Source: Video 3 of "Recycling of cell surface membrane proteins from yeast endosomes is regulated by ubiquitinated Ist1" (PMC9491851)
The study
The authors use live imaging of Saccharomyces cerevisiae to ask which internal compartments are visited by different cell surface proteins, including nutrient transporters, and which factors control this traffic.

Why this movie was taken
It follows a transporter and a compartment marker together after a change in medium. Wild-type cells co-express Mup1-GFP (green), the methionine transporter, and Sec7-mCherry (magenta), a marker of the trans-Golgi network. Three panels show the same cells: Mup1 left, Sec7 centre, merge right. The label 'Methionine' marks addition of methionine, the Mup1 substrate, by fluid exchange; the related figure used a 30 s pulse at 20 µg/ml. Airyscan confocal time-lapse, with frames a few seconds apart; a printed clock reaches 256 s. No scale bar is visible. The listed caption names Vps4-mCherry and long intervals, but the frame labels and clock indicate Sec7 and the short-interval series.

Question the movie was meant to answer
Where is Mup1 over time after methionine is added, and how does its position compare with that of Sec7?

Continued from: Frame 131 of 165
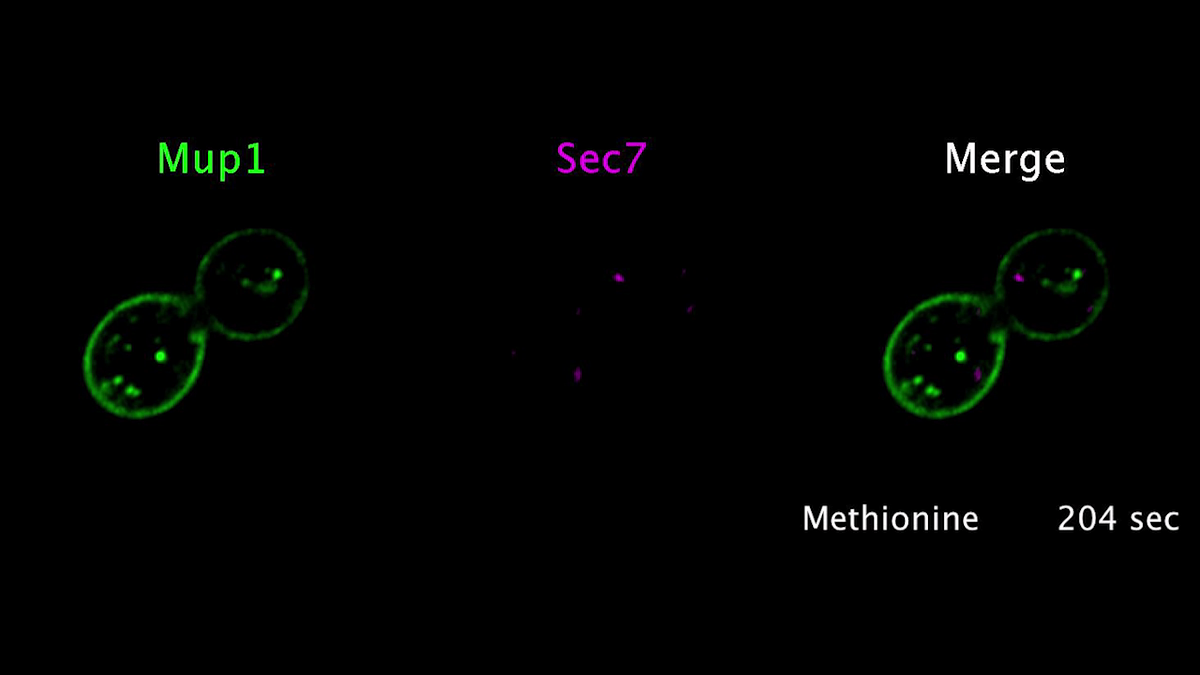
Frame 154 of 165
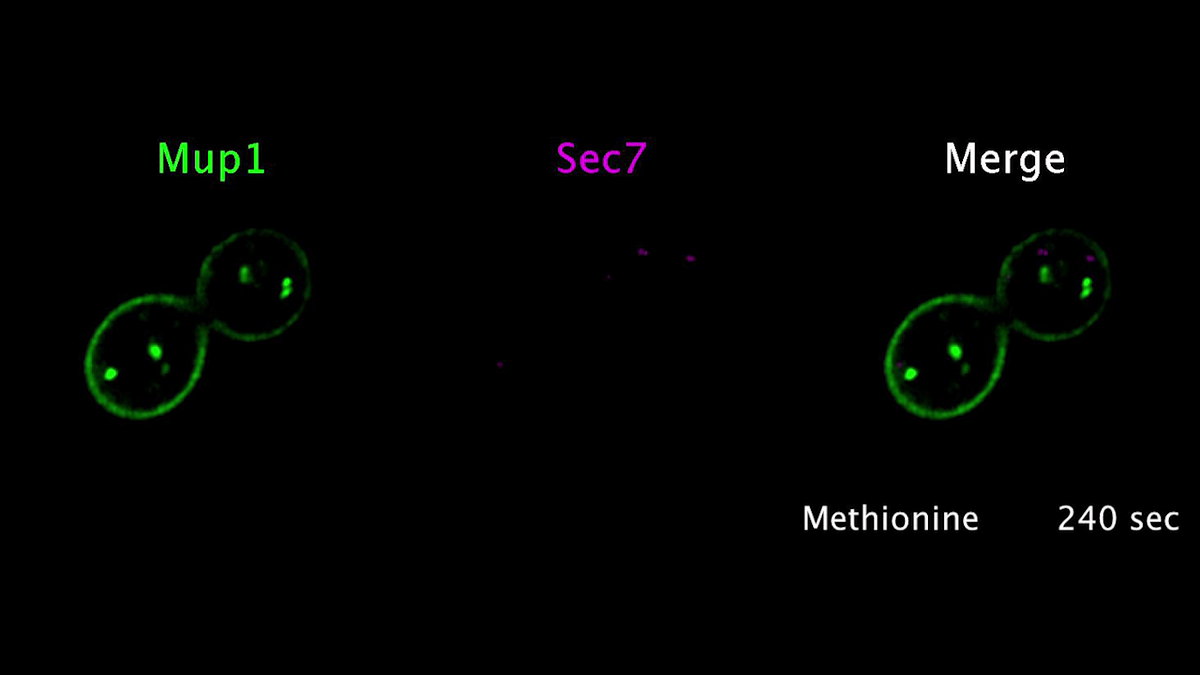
Mup1's endosomal pool in the larger cell probably consolidates here. About eight mostly small puncta at 208 s give way to four or five by 216–220 s and two large, bright ones with faint companions by 240 s. The outline stays constant, so fusion or clustering is plausible, but no merger is seen directly and endosomes could have left the section. Puncta number is therefore a poor measure of delivery. The internal share of Mup1 is steadier, levelling off near a fifth in the larger cell and a third or more in the rounder one, whose rim stays the dimmer of the two. The rounder cell's endosomes form a curved chain, separate, dim, then reappear as an adjoining bright pair near the membrane, again favouring flexible clustering. No vacuole fills.

At 208 s one Sec7 element touches a Mup1 punctum, and a dim spot near the larger cell's rim carries both signals, still faintly at 216 s but gone by 220 s. Like the faint double-labelled spots at 52 and 176 s, this is a candidate for brief trans-Golgi contact, though depth blur or the rim could mimic it. The brightest endosomes remain without detectable Sec7, but weak Sec7 from 228 s limits that evidence.

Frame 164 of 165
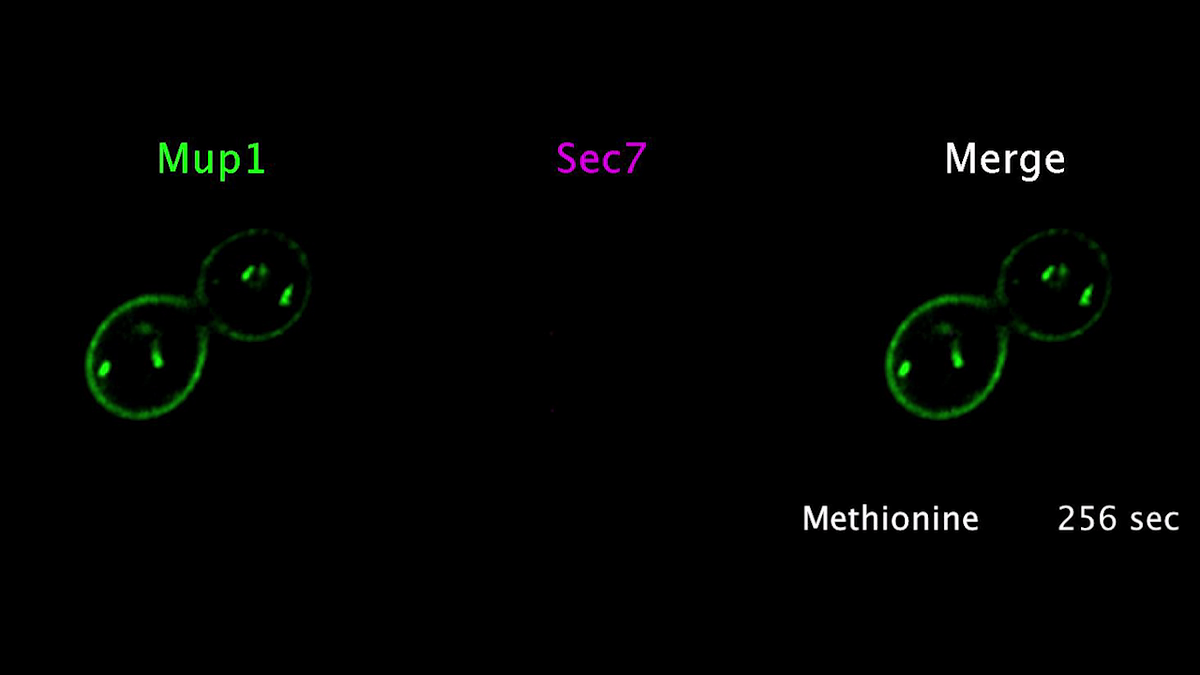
Mup1 ends the movie shared between a weakened surface pool and a few bright endosomes, with no vacuolar filling, so about four minutes covers endosomal delivery but not visible degradation. In this section roughly a fifth of the larger cell's Mup1 signal and about a third of the rounder cell's is internal, probably an underestimate because the brightest endosomes are clipped. Since 32 s, at nearly unchanged outlines, the rims have dimmed by about 36% and 59%, through internalisation plus some bleaching. The larger cell's membrane-side endosome dims to a faint patch from 244 to 252 s, then is bright again at 256 s. Its two inner puncta give way to one bright, irregular body at 252 s, then an elongated one. These reversals fit endosomes moving through the section, clustering and changing shape, and weaken the earlier case for lasting consolidation. The rounder cell's adjoining pair becomes one compact, then elongated body, possibly by fusion or rotation.

At 244 s two Sec7 elements flank that pair, one touching it, but by 248 s the touching one is gone and the Mup1 endosome persists without visible Sec7. This again favours separate endosomes with possible brief contact. Sec7 is essentially undetectable by 256 s while Mup1 outlines stay constant, possibly from mCherry bleaching, so the last image cannot test bypass.

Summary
Methionine uptake marks Mup1 for removal. From other work, Art1-Rsp5 ubiquitinates the transporting form [PMC7449699], endocytosis carries it inward and ESCRT sorts it for vacuolar degradation; none of these molecular steps is visible here. Through about 32 s, Mup1 stays mainly at the plasma membrane, with only faint internal puncta, some present from the start. Clearer Mup1 compartments, probably endosomes, appear from 36–44 s and persist in changing forms. Their contribution grows most after about 150 s: by 204–256 s about a fifth of the larger cell's in-section Mup1 and about a third of the rounder cell's is internal. Both surface rims dim meanwhile, by about 36% and 59% between 32 and 256 s at nearly unchanged outlines, which fits internalisation plus some GFP bleaching. A substantial surface pool remains, and neither vacuole visibly fills. Puncta number and brightness are unreliable from 104 to 164 s, because the section repeatedly shifts depth; the missing Mup1 at 8 s was an optical or acquisition gap. Sec7-marked trans-Golgi elements rearrange throughout, then become nearly undetectable.

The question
The movie answers partly. Mup1 starts at the plasma membrane (frames 1–24), enters discrete internal compartments from 36–44 s (before frame 46), and by 256 s occupies bright endosomes plus the remaining surface. Its bright puncta are separate from Sec7, best seen at 156 s (frame 101): from 36 s on, only about 1–2% of puncta overlap Sec7, no more than when the Sec7 pattern is rotated. In the companion movie with Vps4, about 60% of bright Mup1 puncta overlap that endosomal marker after 250 s, against 2–4% by chance. This favours Vps4-type endosomes distinct from the Sec7 compartment. Brief passage of small amounts is not excluded: faint Mup1 lies within Sec7 elements at 16 s (frame 14), 52 s (frame 36) and 176 s (frame 114), and near the rim at 208–216 s. A trans-Golgi subregion lacking Sec7 could also receive cargo; labelled α-factor enters a Tlg2 region before Sec7 appears [PMC10361720]. Single sections, possible delay between channels and Sec7 loss limit the test; 256 s (frame 164) says nothing about overlap. Without an untreated control, methionine dependence is also unproven.

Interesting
1. The joined cells differ at the surface: from 124 to 180 s the rounder cell's Mup1 rim falls about 40% against 12% in the larger cell, at similar outlines, while its endosomes brighten strongly. Bleaching should take the same fraction from both, so mother and bud could differ in Mup1 supply or internalisation rate. Confidence is low to moderate, given focus shifts and one pair. Whole-cell stacks of many pairs, with a stable membrane marker and mock exchange, would test it.

2. Mup1 endosomes form chains, elongated bodies and, in the rounder cell at 256 s, a partly ring-like group. This could be clustering, fusion or tubular recycling. The shapes are clear, their cause uncertain. Fast volumetric imaging with Vps4 and a retromer or Snx4 marker, plus fusion mutants, could separate these.

3. Sec7 elements fade late while Mup1 stays visible. mCherry bleaching is the simplest explanation, but Vps4-mCherry in the companion movie does not fade over as many images, though its interval, and perhaps its illumination, differed. Movement out of the section or reduced Sec7 recruitment after methionine are alternatives. Confidence in a biological effect is low. Unilluminated cells imaged only at 256 s, mock exchange and a second trans-Golgi marker would distinguish them.

